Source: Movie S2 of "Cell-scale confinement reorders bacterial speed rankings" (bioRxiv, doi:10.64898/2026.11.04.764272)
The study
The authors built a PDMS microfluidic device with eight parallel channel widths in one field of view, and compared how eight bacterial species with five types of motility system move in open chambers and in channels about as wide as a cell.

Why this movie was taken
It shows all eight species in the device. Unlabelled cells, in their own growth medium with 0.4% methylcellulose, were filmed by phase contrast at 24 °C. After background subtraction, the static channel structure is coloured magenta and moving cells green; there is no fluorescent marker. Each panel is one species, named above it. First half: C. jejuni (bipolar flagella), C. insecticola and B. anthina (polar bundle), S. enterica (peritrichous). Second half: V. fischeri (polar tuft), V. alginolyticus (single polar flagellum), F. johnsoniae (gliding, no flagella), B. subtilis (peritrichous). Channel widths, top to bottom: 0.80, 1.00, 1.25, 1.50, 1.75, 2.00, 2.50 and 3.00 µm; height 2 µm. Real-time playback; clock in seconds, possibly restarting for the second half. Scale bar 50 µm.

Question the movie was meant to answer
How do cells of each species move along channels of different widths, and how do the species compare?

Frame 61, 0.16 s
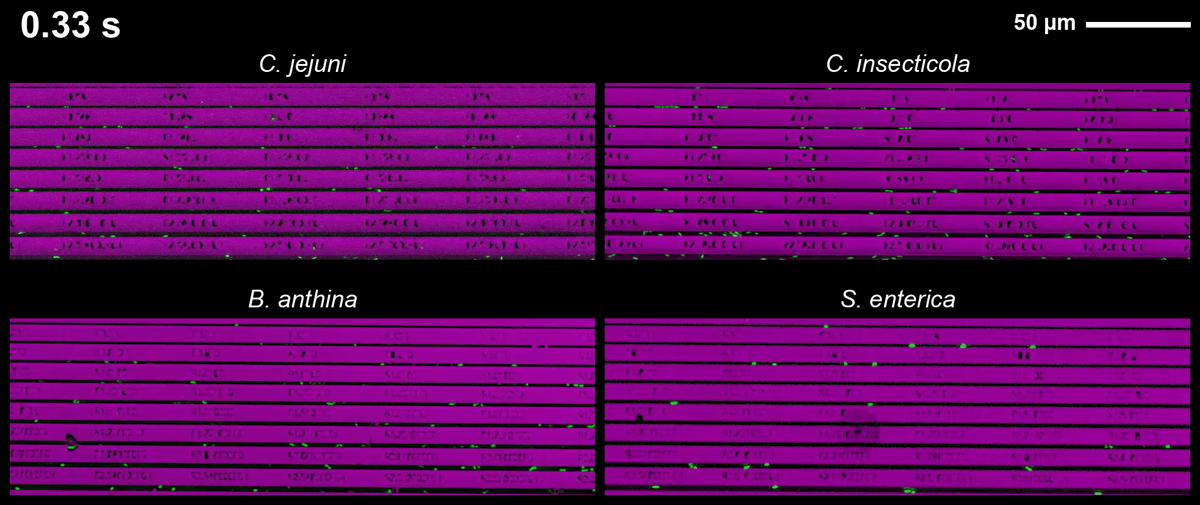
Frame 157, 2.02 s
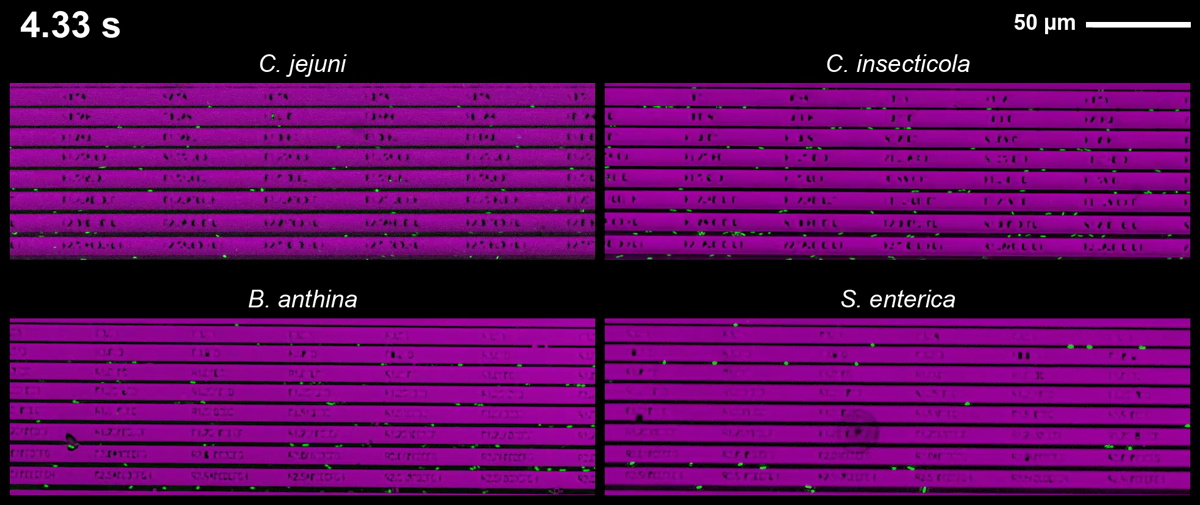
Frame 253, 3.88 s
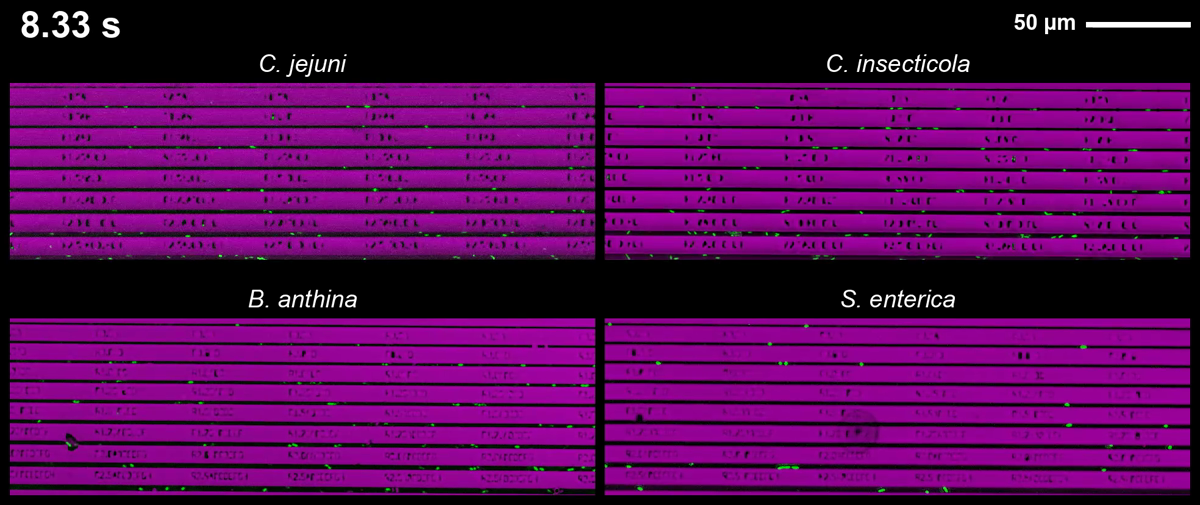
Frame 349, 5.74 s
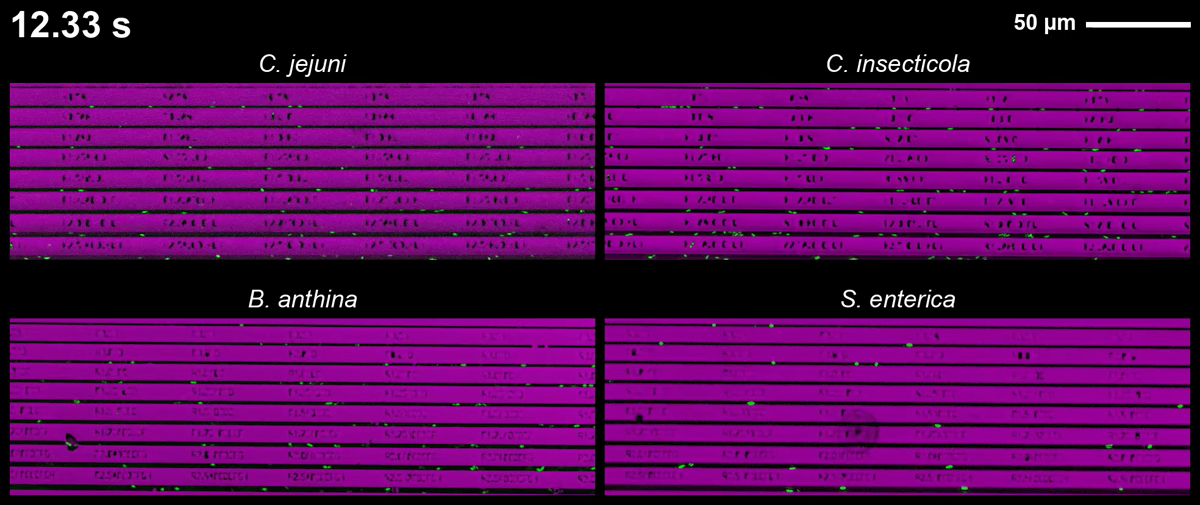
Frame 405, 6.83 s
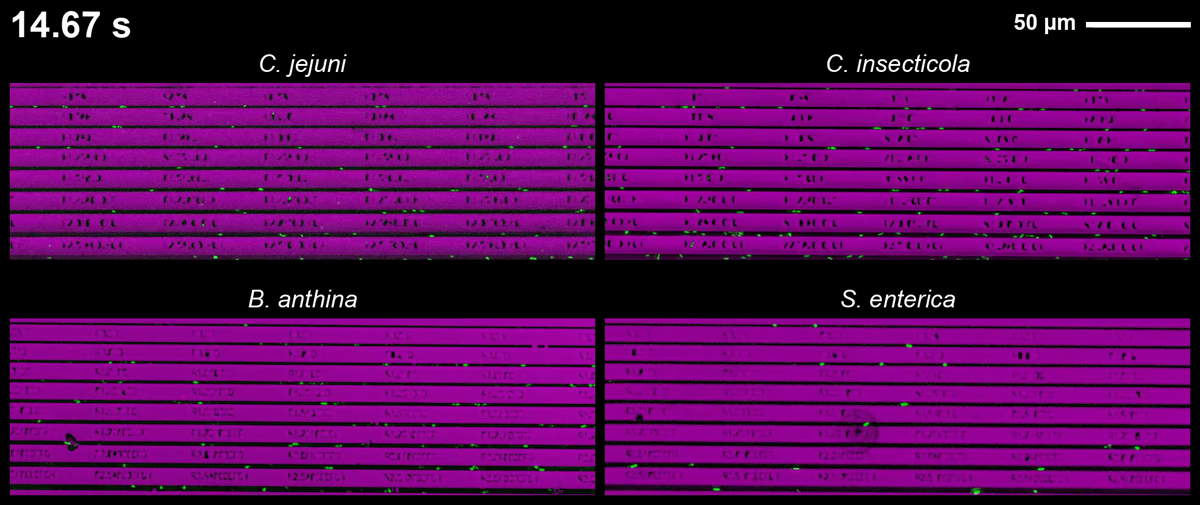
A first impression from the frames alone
S. enterica reverses where its body nearly fills the channel, with the stall as the only visible cost. The notes track one cell that stalls and then runs about 50 µm the other way. Another reverses near 5.4 s (movie clock), and a 0.80 µm cell backs up, stalls 13.2-13.8 s and returns at a similar speed. Equal speed both ways fits a bundle rebuilt at the opposite pole, and labelled Salmonella in 1 µm passages do this (PMC12820085). The channel is 2 µm tall, however, so a short cell might tilt or swing vertically, which this view cannot show. The notes do not weigh that alternative.

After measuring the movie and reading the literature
Salmonella reverses in channels; longest pause is site-bound
Three Salmonella cells in the two narrowest channels turned back eight times, six times at about their old speed, but other cells turned in wider channels too, the two longest pauses were one cell at one spot, and the same group had already shown labelled Salmonella reversing by rebuilding its flagellar bundle at the other end.

What cannot be tested comes first. Flagella and poles are invisible here, so the proposed mechanism, a bundle rebuilt at the opposite pole, is untested in this movie. An indirect test, whether cells look shorter while turning as they would if swinging upright, came out partly against a body that stays level: 11 of 33 turns showed shortening above 15%, against 10% of straight-run windows.

The reversals themselves are real. I counted 33 by 16 cells (kymographs). In the extra uppermost channel two cells turned five times; in the 0.80 µm channel one cell of four turned three times. Six of these eight turns kept speed within a ratio of 0.75-1.33, but only 12 of 25 did in wider channels, so equal speed is not a general property.

Two parts of the claim fail. Reversal is not tied to a body that fills the channel, since most turns were in wider ones. And the long stall is not a general cost: 27 of 33 turns took 0.42 s or less, while the two longest pauses were one cell at exactly the same pixel, which no cell passed. The static image is unusually weak there, consistent with a partial block or debris, but it is the authors' projection and could hold the cell's own shadow. One cell and two arrivals is thin evidence.

The first reader was right to worry about the 2 µm height. In the 0.80 µm channel a short cell passes a long one going the other way with sizes conserved, presumably stacked vertically. The long 0.80 µm cell probably cannot flip: its estimated 2.8 µm length exceeds the height, and none of its three turns is shortened. That is one cell, an approximate blur correction, and two of its turns were near another cell. The shorter line-1 cells could flip; one looks nearly end-on during a 0.58 s pause. Less motion blur or simple tilting would also shorten a cell, and I could not separate these.

The nearest paper I opened is from the same group: labelled Salmonella in one-micrometre-square passages kept its orientation and re-formed its bundle at the opposite pole (PMC12820085). It already meets the proposed test, because reversals persist when height is cell-scale as well. Jammed E. coli do something similar in about half a second (PMC7326100).

The source paper gives S. enterica only as speed and cell width and plots reversals for four other species. What is left is small: these reversals in an unlabelled 2 µm-high device, one site-bound pause, and an open question about short cells. Nothing was replicated outside this field.

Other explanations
1. Vertical swing through the 2 µm height: ~10% for the 0.80 µm cell, ~35% for the line-1 cells. For: excess shortening at turns (11 of 33 against 10%); line-1 track 0 shrinks to 3.6 px against a width of 3.2 px during its 0.58 s pause; vertical room is real, since in the 0.80 µm channel a short cell (4.6 px) passes a long one (6.9-7.4 px), sizes conserved, presumably stacked. Against: track 1 is little shortened at its free turn (4.4 against 4.8 px). Shortening has other causes: less motion blur when slow, more frames to take a minimum from in long dwells, tilt without a flip, and at x=238 subtraction of its own shadow. None was separated.
2. All motors reverse and the same bundle pulls, or filaments wrap: ~10%. Not visible here; labelled Salmonella always trailed its bundle.
3. Turns triggered by obstacles or encounters: may act alongside any mechanism. For: x=238; particle at 12.75 s; 12 of 33 turns within ~7 µm of another cell. Against: 21 of 33 isolated; no chance rate for encounters was computed.
4. Identity exchange at crossings: small for the line-1 turns; possible for the 0.80 µm cell at 6.33 s, where a similar-sized cell (6.5 against 6.2-7.0 px) is within 1 µm soon after.
5. Drift or splicing: rejected; neighbours move both ways at once.

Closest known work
PMC12820085 (opened by passages; same group): labelled Salmonella in one-micrometre-square passages keeps its body orientation; the rear bundle comes apart and re-forms at the opposite pole. Same: species, scale, reversal. Differs: labelled, and cell-scale in height too, so it already answers the finding's proposed test (reversals persist). Its Movie S11 and supplement were not seen. Left as new here: only that reversals occur in this unlabelled 2 µm-high device, and one cell's site-bound pause.
PMC7326100 (opened in part): jammed E. coli reverse in about 0.5 s by re-bundling on the other side, with or without body rotation. Differs: swarm or quasi-2D, non-switching mutant.
PMC7214458 (opened by passages): E. coli in tunnels down to 1.4 µm, non-tumbling strain, so reversals not studied.
PMC13078776 (search result only): E. coli chemotaxis in lanes.

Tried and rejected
Reversal only where the body fills the channel: rejected, 25 of 33 are in wider lines. Stall as a general cost: rejected, 27 of 33 turns take <=0.42 s. My earlier statement that speed is similar on both sides across widths: withdrawn, 18 of 33. My earlier statement that no clear shortening occurs: narrowed to the 0.80 µm cell (0 of 3) and track 1's free turn. Lithographic step at x=238: not established. FWHM trace for track 6: unusable near neighbours. Line-7 object (length 3.0-11.3 px) as length control: weak, may be more than one cell. Static image at x=238 with the cell away: dip persists but does not exclude a shadow in the authors' projection. Speeds here (line means ~4-20 µm/s) often exceed the published means; few, mobile-biased tracks, not resolved.

